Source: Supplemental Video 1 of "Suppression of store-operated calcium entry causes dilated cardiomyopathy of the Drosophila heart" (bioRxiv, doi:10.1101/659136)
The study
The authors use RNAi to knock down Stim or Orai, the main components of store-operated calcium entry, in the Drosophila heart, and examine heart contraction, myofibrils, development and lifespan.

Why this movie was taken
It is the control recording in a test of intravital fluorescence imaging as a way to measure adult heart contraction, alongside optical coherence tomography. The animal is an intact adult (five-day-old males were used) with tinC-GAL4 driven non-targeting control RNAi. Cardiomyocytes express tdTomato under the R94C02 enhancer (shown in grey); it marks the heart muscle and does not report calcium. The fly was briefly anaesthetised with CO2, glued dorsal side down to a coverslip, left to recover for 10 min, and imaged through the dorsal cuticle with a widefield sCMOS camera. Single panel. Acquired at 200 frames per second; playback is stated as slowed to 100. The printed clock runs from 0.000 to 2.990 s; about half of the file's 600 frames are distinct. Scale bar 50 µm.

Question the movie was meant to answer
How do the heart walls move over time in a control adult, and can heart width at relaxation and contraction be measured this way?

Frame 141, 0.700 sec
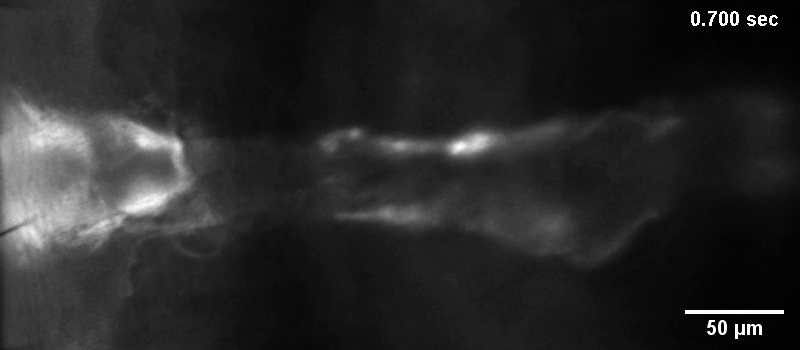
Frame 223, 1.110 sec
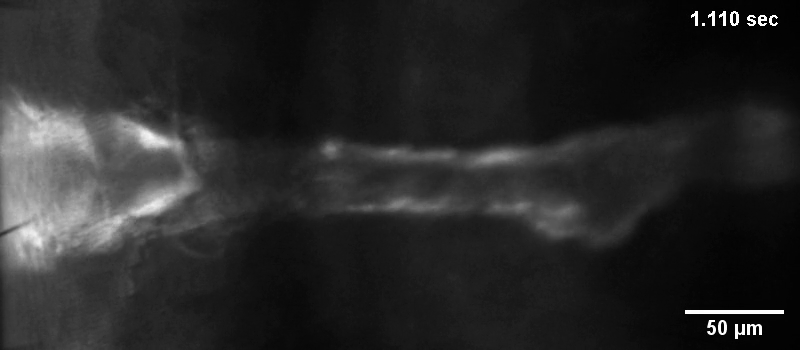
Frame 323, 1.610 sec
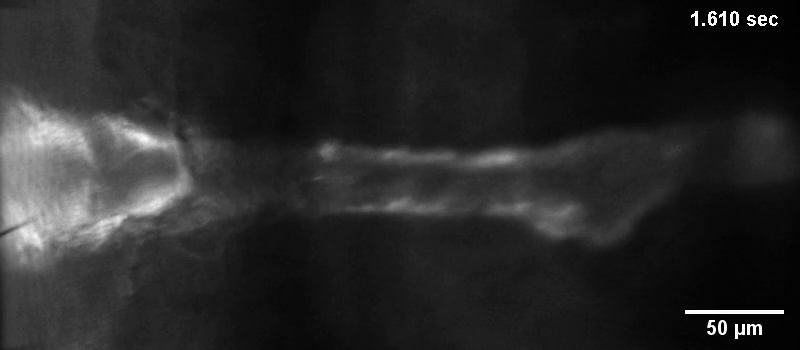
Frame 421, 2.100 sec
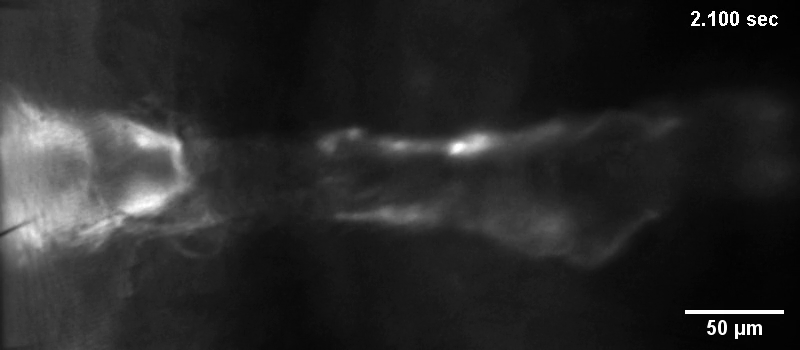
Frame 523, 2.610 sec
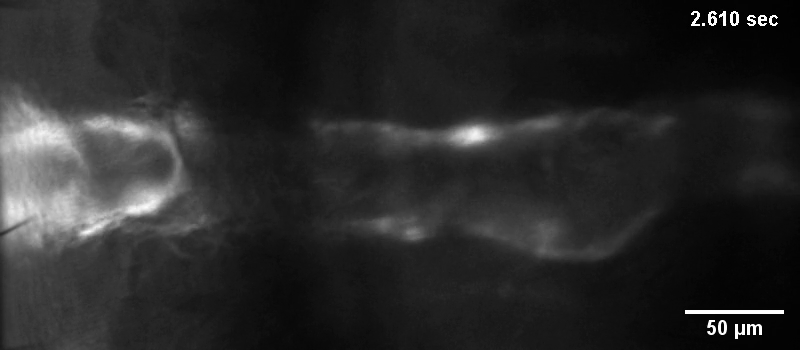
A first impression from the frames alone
The beat reversed after a rest hardly longer than one that the forward rhythm had already survived. Seen: the neck stays open for about 0.11 s near 0.69-0.80 s, and the next beat still starts in the distant chamber. It stays open for about 0.10-0.11 s from 2.08 s, and then the heart is inflated from the tapering end. The kymograph plateaus at the two rests have similar length. Inference: the distal pacemaker need not have failed. The opposite pacemaker may simply have fired first while the next forward beat was late, as a race or an active neural start. This qualifies the notes' suggestion that the distal pacemaker fell silent. The distal region is afterwards invaded by every reversed wave at 0.13 s, which could keep it reset.

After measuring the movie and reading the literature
Fly heart reversed after a rest already survived
In each of two adult fly hearts, one reversal of the beat followed a rest about as long as (or shorter than) one that the forward rhythm had survived, so a long rest alone does not explain the switch, though wall motion cannot show which pacemaker changed.

No test here can identify the cause: tdTomato shows walls, not excitation, and there is one switch in each of two animals. Calcium at both ends, nerve manipulation and many reversals would be needed.

The adult fly heart can be driven from either end. In this control recording, 15 of 15 forward contractions travel right to left and then 6 of 6 start at the left. The first reader noticed that the rest before the switch was hardly longer than an earlier one that ended in an ordinary forward beat.

That holds. By one motion threshold the surviving and pre-switch rests last 95 and 95 ms in the neck, 100 and 110 ms in the right chamber, and 85 and 65 ms in the left chamber. It is no splice: motion starts at 437->438 in left regions only and spreads right over two frames with a steady background. The visible left chamber bulges before it contracts, which suggests a source off-screen.

The other adult, Stim RNAi, also reverses; its right-side wall rest was 60 ms before the switch against 75-80 ms survived, although a partial narrowing interrupts it. Neither larva shows a reversal.

The mechanism is less certain. For a switched-on left end: in the control, 10 of 14 forward intervals at the left exceeded its longest reversed interval (133 ms), yet it did not escape; and first reverse motion came 160 ms after its last contraction, against 184 ms tolerated once. Against: measured contraction to contraction, left silence is 183 vs 184 ms in the control and about 182 vs 167 ms in the second adult. There, forward and reversed periods overlap, with only 2 of 15 forward intervals above the longest reversed one. The right end's silence at ignition is within its survived range at three of four right-side control sites (x660 is over), but 2-12 ms above it at 3 of 3 sites in the second adult. By the time the reversed wave arrived it had been silent longer than ever before in both. Slowing or silencing of the right pacemaker therefore remains a serious rival, and a left activation and a right slowing may occur together.

The first reader's caution, that the distal pacemaker need not have failed, is fair. The suggested race is disfavoured only in its fixed-rate form and only in the control. That later invasion keeps the distal end reset is untested. Both adults switch at the same frame number, unexplained.

The paper does not report direction; Figure S3, its figure of this experiment, plots neither direction nor rests. Periodic reversal in intact flies is known, and an unopened 2005 paper's title reports neural initiation of retrograde beats. What is left is a small timing comparison from two switches.

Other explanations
(1) Right pacemaker slowed, was inhibited or fell silent, and the left end escaped. For: the longest right silences precede the switch in 2 of 2 adults (222-233 ms in Video 1, 221 ms at x720 in Video 2, to the reversed contraction), and at ignition right silence is at or slightly above the survived maximum in Video 2. Against: the longer figure includes conduction of the reversed wave. Not excluded; about 30%, and it could act together with left activation.
(2) Passive fixed-rate race. Against: Video 1, 10 of 14 left intervals exceed 133 ms without escape. Weak in Video 2 (2 of 15 exceed 145 ms). About 10%.
(3) Mechanical trigger: fluid from off-screen stretches and fires the left end. For: inflation precedes visible contraction. Against: inflation accompanies later reversed beats too, so it fits ejection by an unseen segment. About 9%.
(4) Splice or other artefact. Against: only left regions change at 437->438, background steady. About 2%.
(5) Locked to the start of recording. Both adults first move at 437->438 (2 of 2). No intensity transient marks light onset and the clips come from 10 s recordings, so untestable. About 4%.

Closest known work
Nearest opened: PMC5362267 (passages only): intact adult Drosophila, fluorescence wall tracking, anterograde and retrograde epochs, periodic reversal. Same: reversal in the same kind of preparation. Left as new: comparing rests before switching and non-switching beats, which was not in the passages read.
Dulcis and Levine 2005, 'Glutamatergic innervation of the heart initiates retrograde contractions in adult Drosophila': NOT opened (not found); title only, in the reference lists of PMC5362267 and PMC13739268. By its title it already supplies the neural-start mechanism. It may also report pauses at reversal, which I could not check.
Wasserthal 2007: title only; not opened.
PMC3713048, PMC2944847, PMC13542457, passages only: mosquito reversal frequency, rates and abdominal contractions; no pause comparison in the passages read.
PMC13739268: only reference-list matches. PMC8623483, PMC6337577, PMC6121077: nothing relevant returned.

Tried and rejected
Splice, duplicates and intensity steps: none found. Width-threshold closing times for reversed beats mislead because those beats over-inflate the tube; tangent onsets and first-motion maps used. A left-wall drift before the switch as an early warning: dropped, as Video 2 has similar shoulders before forward beats.
Withdrawn on rechecking: my earlier statement that in both adults the right end was silent no longer than it had survived, and the left end for less. It mixed contraction onset with first motion. Like for like, left silence is 183 vs 184 ms (Video 1) and about 182 vs 167 ms (Video 2); right silence at ignition exceeds the maximum by 2-12 ms at 3 of 3 Video 2 sites.
The Video 2 narrowing near frame 425 is unexplained: if it is a beat, left silence before reversal is only about 84 ms.
Not run: first-motion timing applied to every forward beat, which would make the comparison fully like for like. Larval Video 4 ends were too noisy for direction.

